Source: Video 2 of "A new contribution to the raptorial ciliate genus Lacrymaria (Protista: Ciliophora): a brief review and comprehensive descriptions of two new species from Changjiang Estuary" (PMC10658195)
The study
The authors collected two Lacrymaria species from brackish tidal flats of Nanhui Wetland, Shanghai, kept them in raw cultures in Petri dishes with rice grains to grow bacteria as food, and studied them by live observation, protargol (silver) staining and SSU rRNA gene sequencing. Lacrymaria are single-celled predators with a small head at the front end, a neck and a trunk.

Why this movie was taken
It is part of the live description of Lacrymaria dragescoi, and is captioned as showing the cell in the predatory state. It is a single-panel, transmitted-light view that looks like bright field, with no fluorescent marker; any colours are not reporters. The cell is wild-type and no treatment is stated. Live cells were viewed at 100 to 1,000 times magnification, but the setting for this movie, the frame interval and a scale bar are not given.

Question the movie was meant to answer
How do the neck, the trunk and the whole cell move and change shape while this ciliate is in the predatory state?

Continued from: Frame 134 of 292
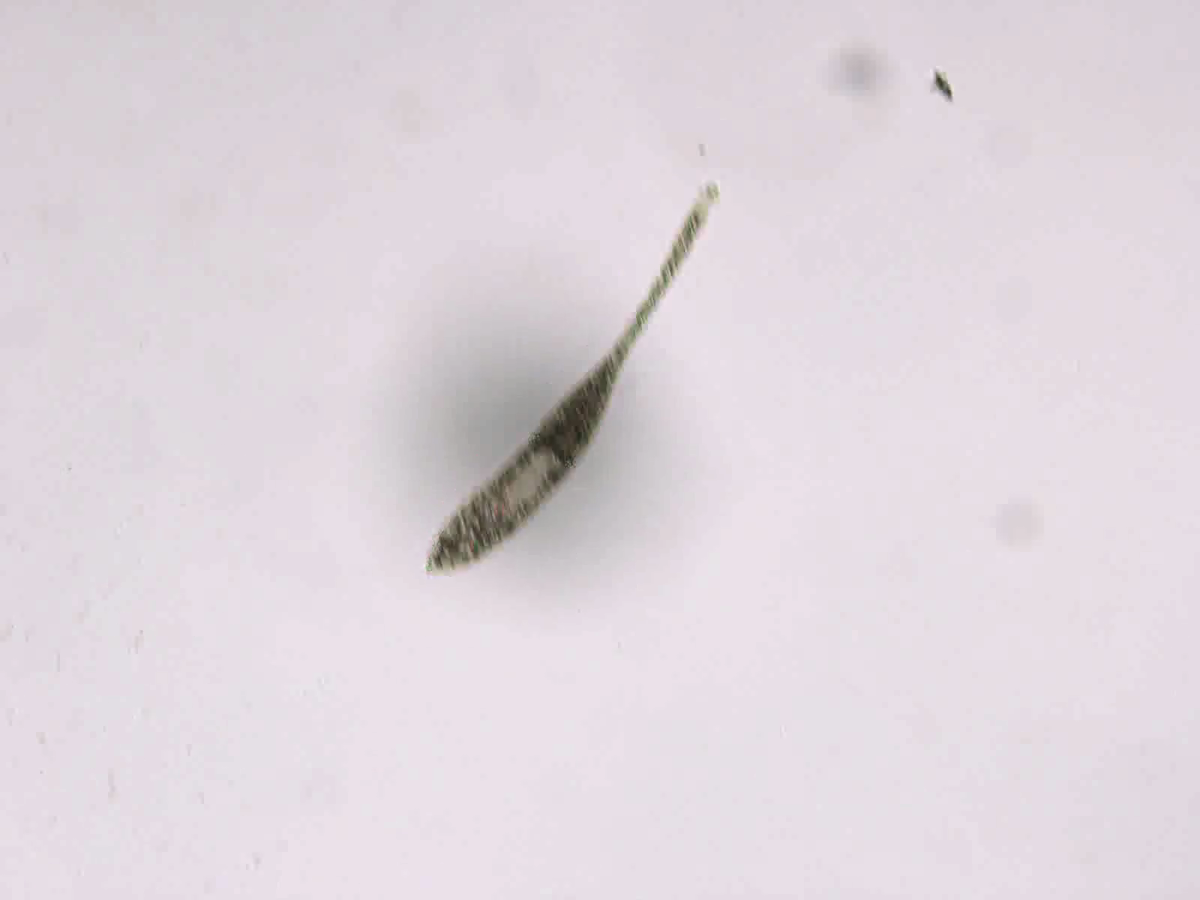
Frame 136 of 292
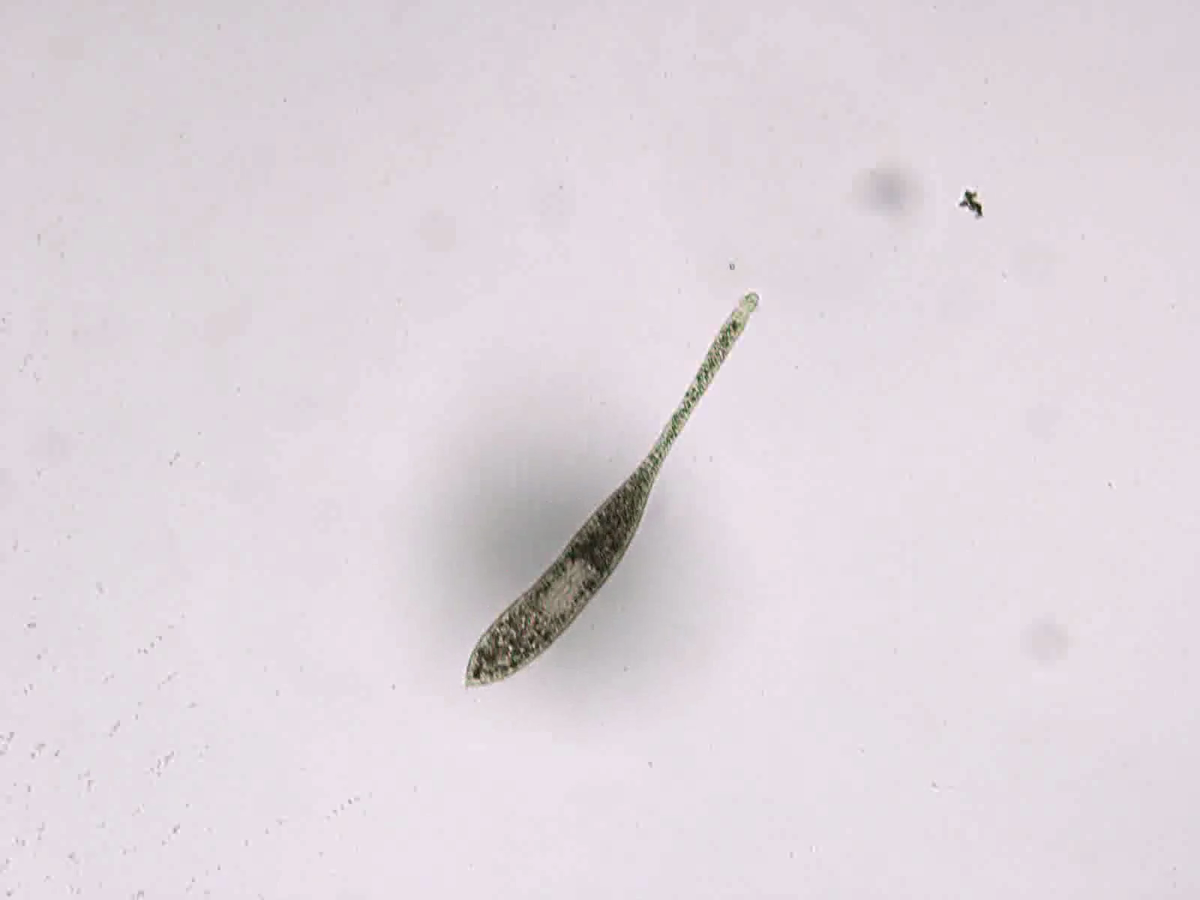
The cell keeps gliding slowly with its neck fully out, moving as one piece. Relative to debris, the head and rear each advance about a twentieth of a trunk length, while the neck stays straight and the same length within error. Head and trunk cilia are probably still beating forward together, with no sign of the contractile fibres shortening the neck.

Having drawn near the small speck, the head is now passing beside it: their separation hardly changes. The head neither turns nor touches it, and the larger particle lies well ahead, so this remains search rather than attack.

Now that the motion blur is gone, the lengthwise lines again cross the pale window, consistent with ciliary rows. Granules fill the neck but stop short of the clear head, so trunk and neck appear to share granular cytoplasm while the head remains distinct.

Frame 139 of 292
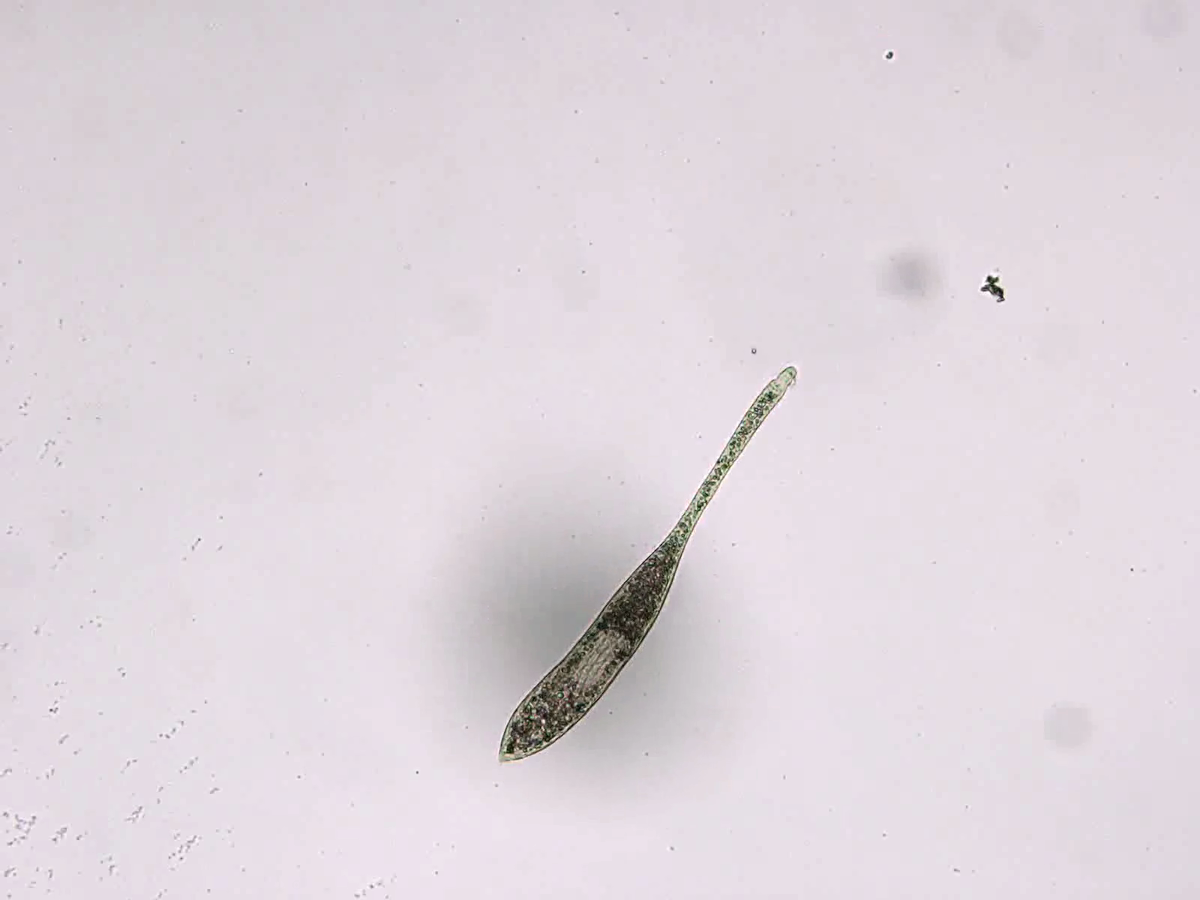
The cell keeps gliding forward at a steady, slow pace, and its outer neck begins to curve gently, the first hint of steering since the long reach. Relative to debris, head and rear each advance about a sixteenth of a trunk length while the neck keeps its length, so trunk cilia probably still supply much of the thrust. The head's path runs slightly to one side of the neck's line, however, carrying it away from the small speck as it passes. Uneven beating of the head cilia probably tilts the neck tip, although slight one-sided contraction or drag could do the same.

The turn leaves the trunk's gentle curve nearly unchanged, as in earlier cycles where the neck changed heading first. It is far gentler than the backing folds and shows no shortening, and the head touches nothing, so this looks like continued searching. The lengthwise lines across the pale window are now sharp, again consistent with surface ciliary rows.

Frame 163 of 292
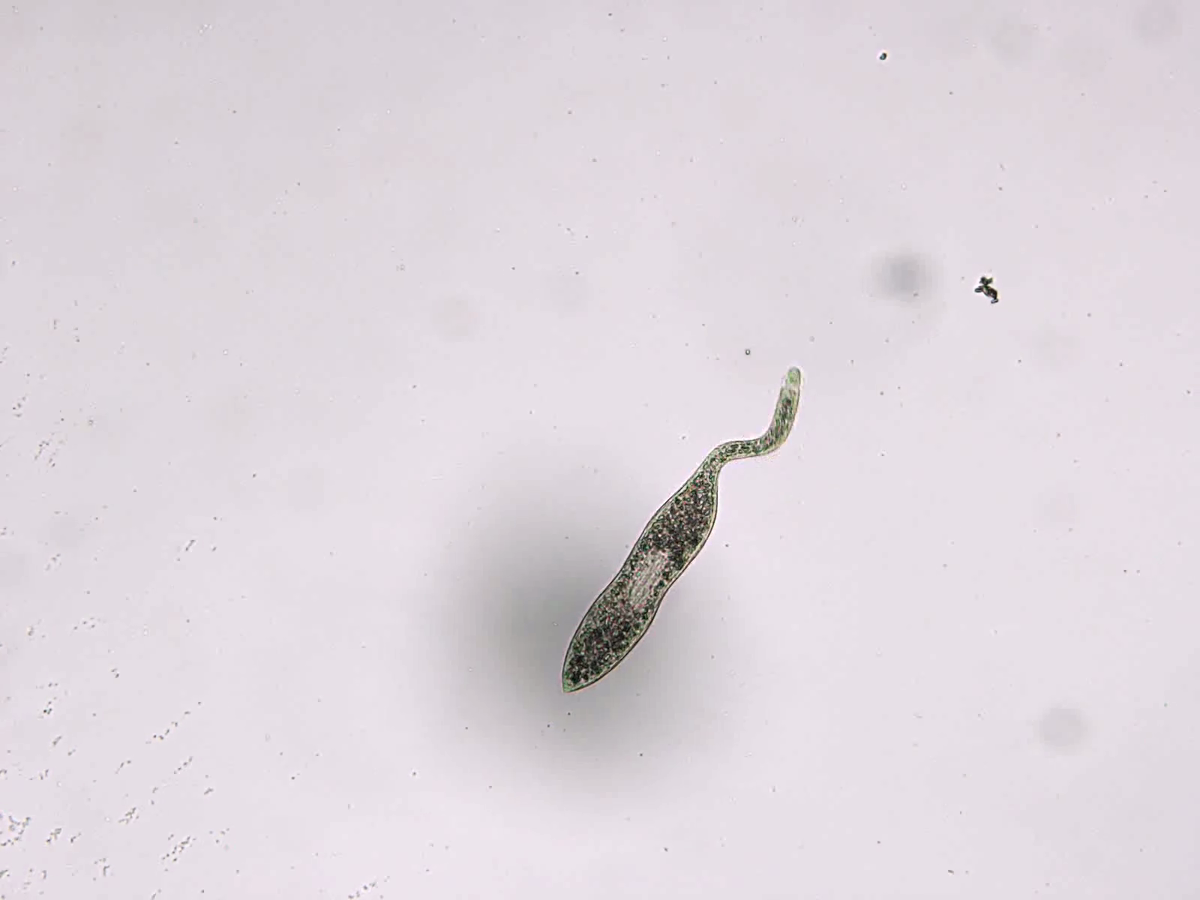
The cell ends its glide by pulling back its head and folding its neck while the trunk almost holds its place, and by the end the fold is already starting to reopen. For most of the interval, head and rear advance together, the rear by about two-fifths of a trunk length relative to debris. The outer neck curves farther and the trunk straightens into line, so the gentle steering becomes the whole cell's course.

The head then reverses quickly, retreating more than half a trunk length in five frames, while the rear slips back only a few hundredths. The neck loses roughly a third of its length, thickens and buckles into an S that turns the head away from its recent course. The fine cilia swept back along the head during the glide are no longer seen there, which fits reversed head cilia, probably with contractile fibres shortening the neck against a trunk that still resists. The front of the trunk swells and a slight waist forms near the pale window, again consistent with returning cytoplasm. In the last frame the S begins to open and the head moves forward again.

The reversal begins near an out-of-focus object, but no contact is visible, so either a stimulus or a spontaneous search reset remains possible.

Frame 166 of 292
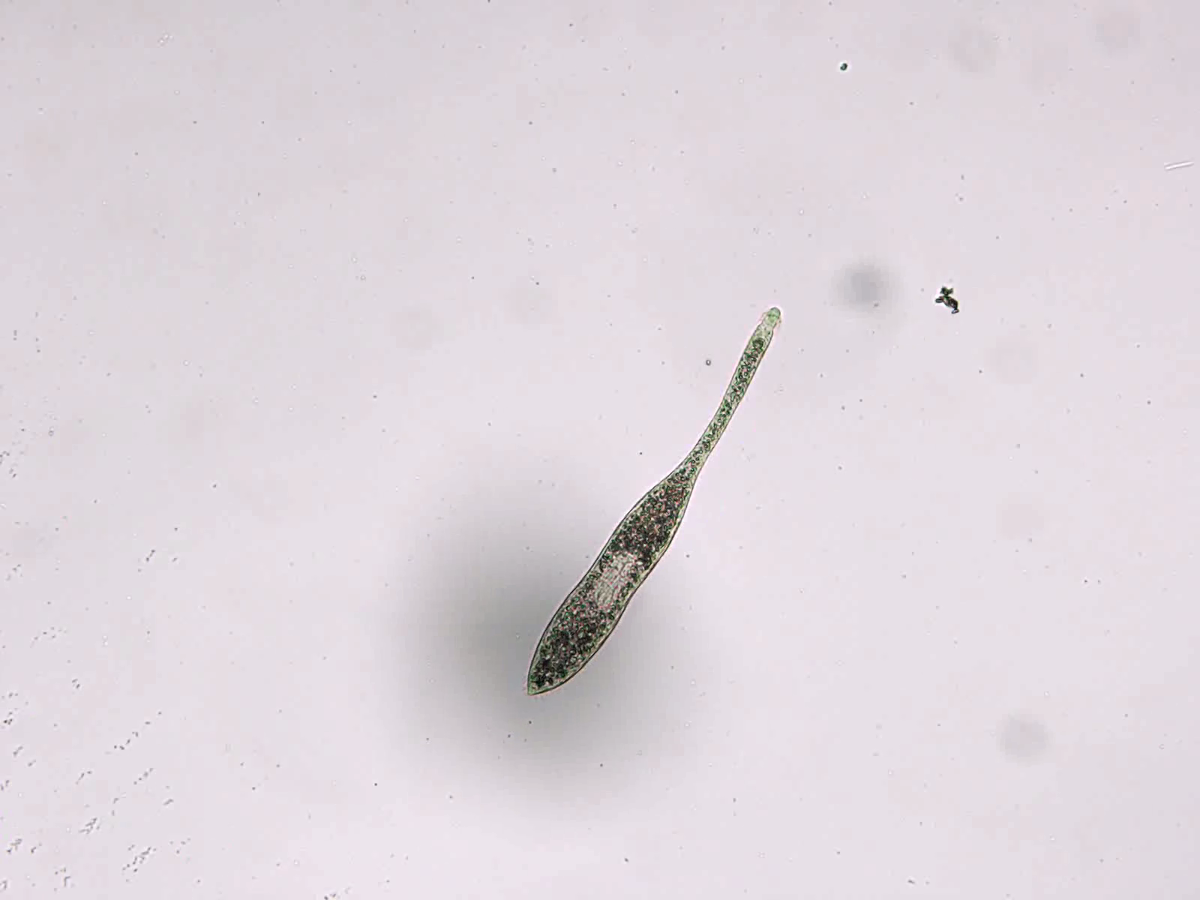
The cell cuts its reset short: the neck unfolds and reaches out again almost in line with the trunk, and no larger backing run follows. Relative to debris, the head advances about a quarter of a trunk length while the rear creeps forward only a few hundredths, so the neck does most of the work.

The S-bend opens first, when the head moves fastest. The neck then straightens, thins and gains about a fifth in length as the head slows. Fine cilia again lie swept back along the sides of the head, so forward-beating head cilia probably pull it out once the contractile fibres relax, although elastic recoil of the folded neck could add to the quick start. The shoulder becomes a smoother taper while the mid-trunk waist persists, suggesting that the neck draws first on nearby cytoplasm and surface.

The head passes to one side of the out-of-focus object without turning toward it or touching anything visible, which favours continued searching over a strike.

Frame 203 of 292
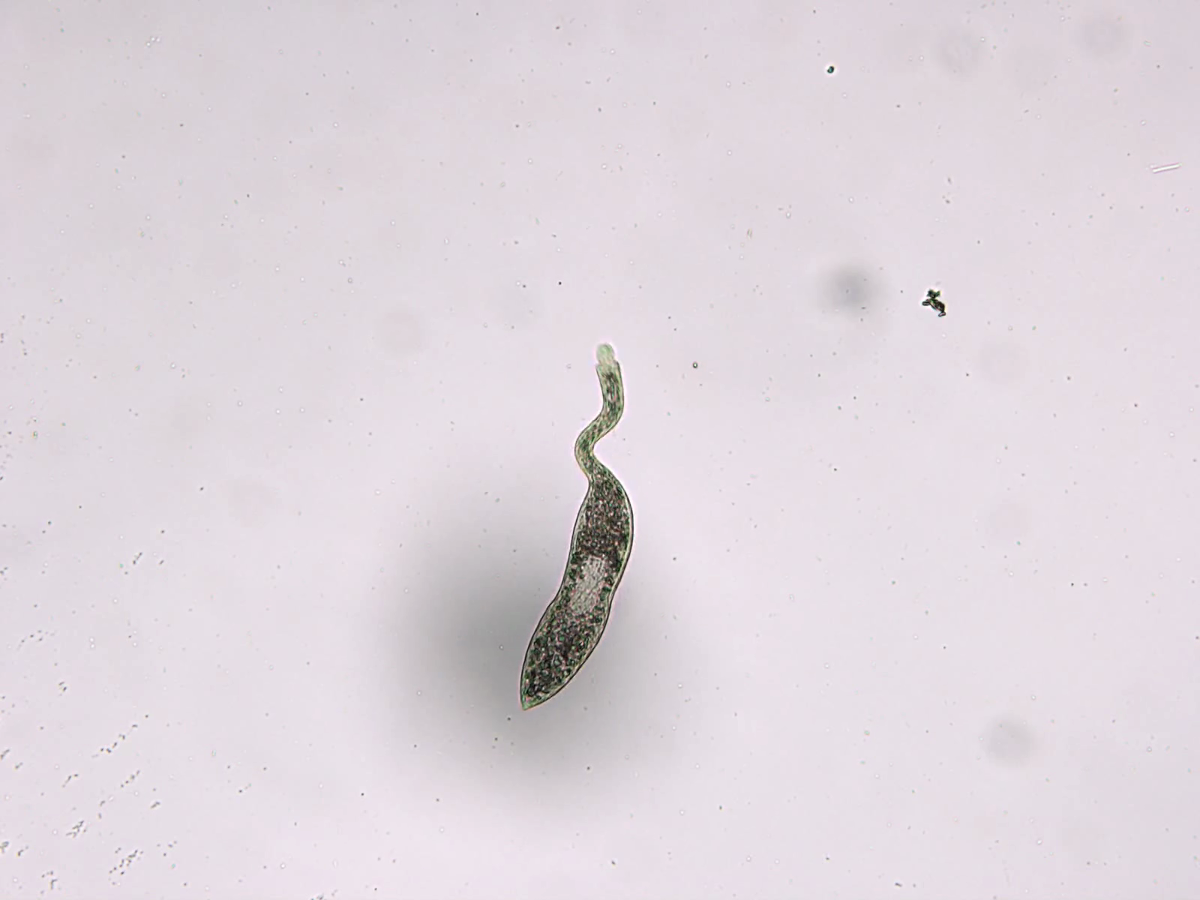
The cell finishes its reach, makes a full fold, turn and reach cycle, then retracts again, searching a new sector with almost no net travel: its rear stays within about a tenth of a trunk length of where it began relative to debris. The neck first extends a little more, then thickens and bends as the head stalls. The head whips back about a trunk length as the neck folds into a hook, with only a small backward slip of the trunk, so contractile fibres probably add to any ciliary reversal.

The hook points to one side, but the neck reopens to the other, about 50 degrees from its old course, so the direction of the folded head was not its next heading. Fine cilia lie swept back along the head as the neck lengthens by nearly half, slowing as the rear follows and the shoulder bend spreads back past the pale window.

Finally the neck shortens by about a quarter to a third into an S and the shoulder swells. The clear head keeps its size while the neck end widens behind it, so shortening seems confined to the neck. No prey contact is visible.

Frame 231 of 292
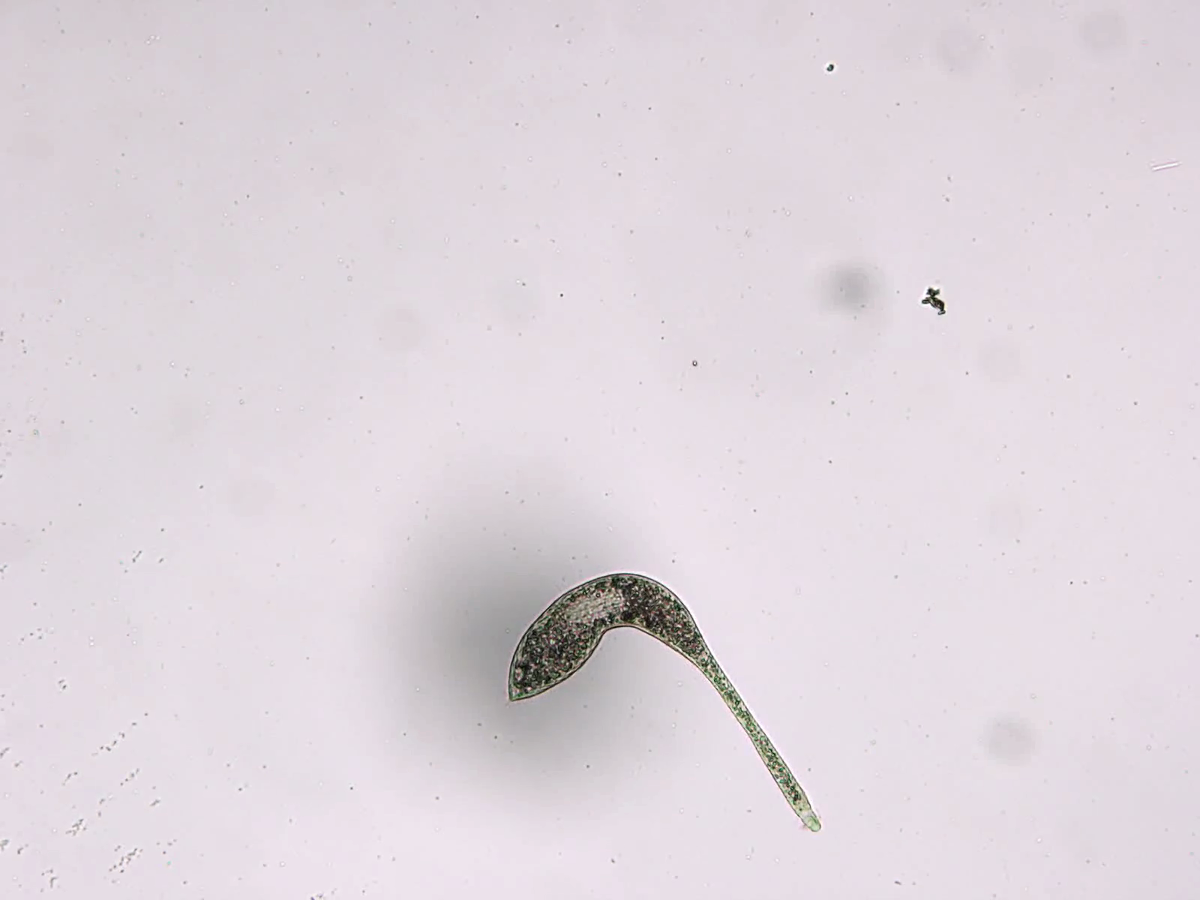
The cell converts its retraction into a near U-turn, and this time the trunk curves round behind the neck. First the head whips back more than half a trunk length while the neck buckles one way, then the other, ending in a hook. The rear slips back only about a sixth, so ciliary reversal plus contractile-fibre shortening still fits.

The hooked head points to one side, then swings across and reaches out the other way, about 110 degrees from the trunk's axis and some 165 degrees from the neck's previous course. The new heading lies on the side of the last bend, but the bend switched sides during the fold, so an earlier moment would have pointed the other way.

The head advances fastest as the neck unfolds, then slows while the neck thins and lengthens by well over half. Fine cilia lie swept back along the head, so forward-beating head cilia probably pull it out. The bend meanwhile passes from neck base to mid-trunk, where the inner edge begins to notch beside the pale window, and the rear creeps back to about where it began, probably by trunk cilia. The cell has thus re-aimed with almost no net displacement of its rear. No prey contact is visible, so this remains search.

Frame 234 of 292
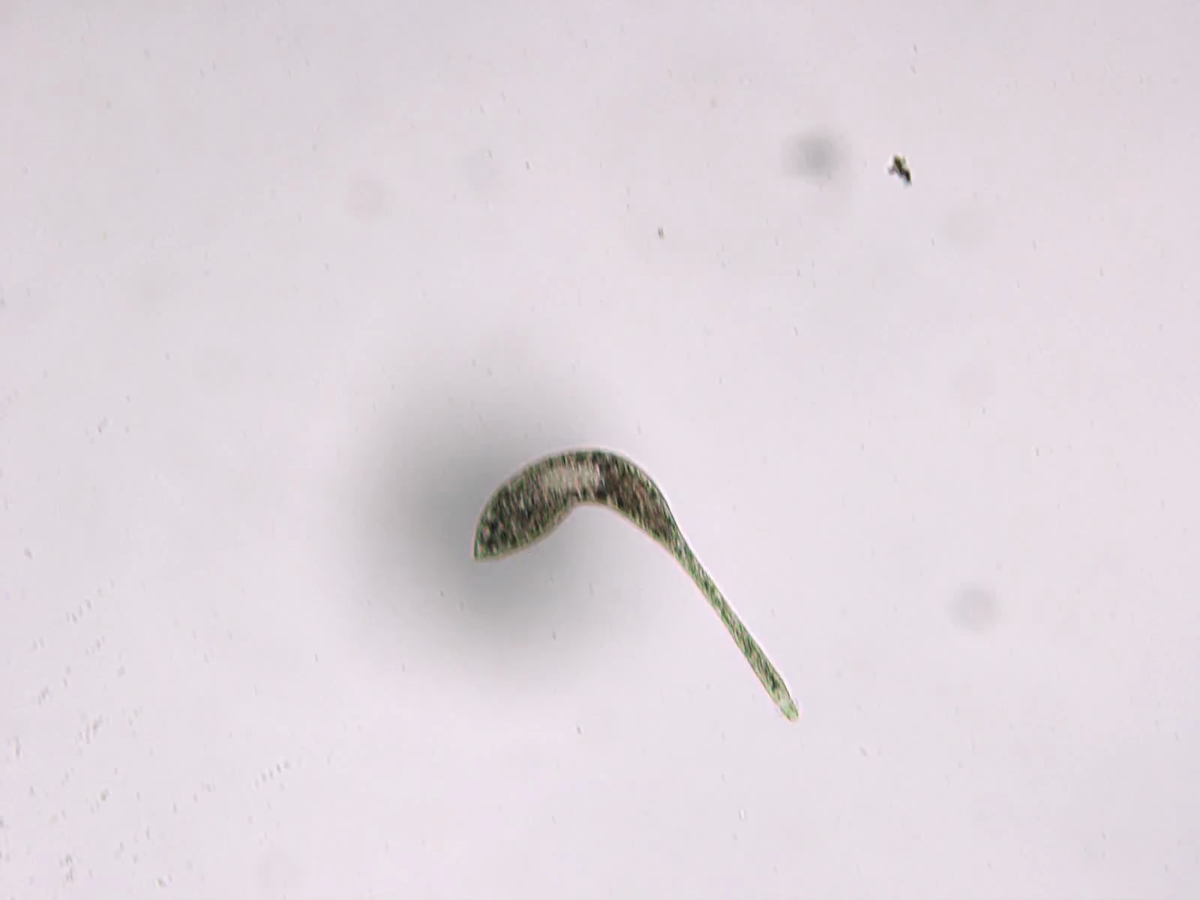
The cell begins turning its U-turn into travel: the neck holds its chosen heading while the trunk follows it round. Most of the apparent displacement is re-centring of the view. Relative to debris, the head advances only about a twelfth of a trunk length and the rear slightly less, roughly a twentieth, at a slow and fairly even pace. The neck stays straight and on course, and any lengthening is within measurement error, so the fast reach has given way to a slow glide.

The trunk's arch opens slightly. Its rear half swings several degrees, and the pale window and shoulder shift forward along the curve, which suggests the trunk is drawn along a bent path rather than pivoting rigidly. Head cilia probably supply a steady pull while trunk cilia push, with some elastic straightening possible. Motion blur makes the granules look streaked, so they do not show cytoplasmic flow. The head touches nothing visible, so this remains the follow phase of searching.

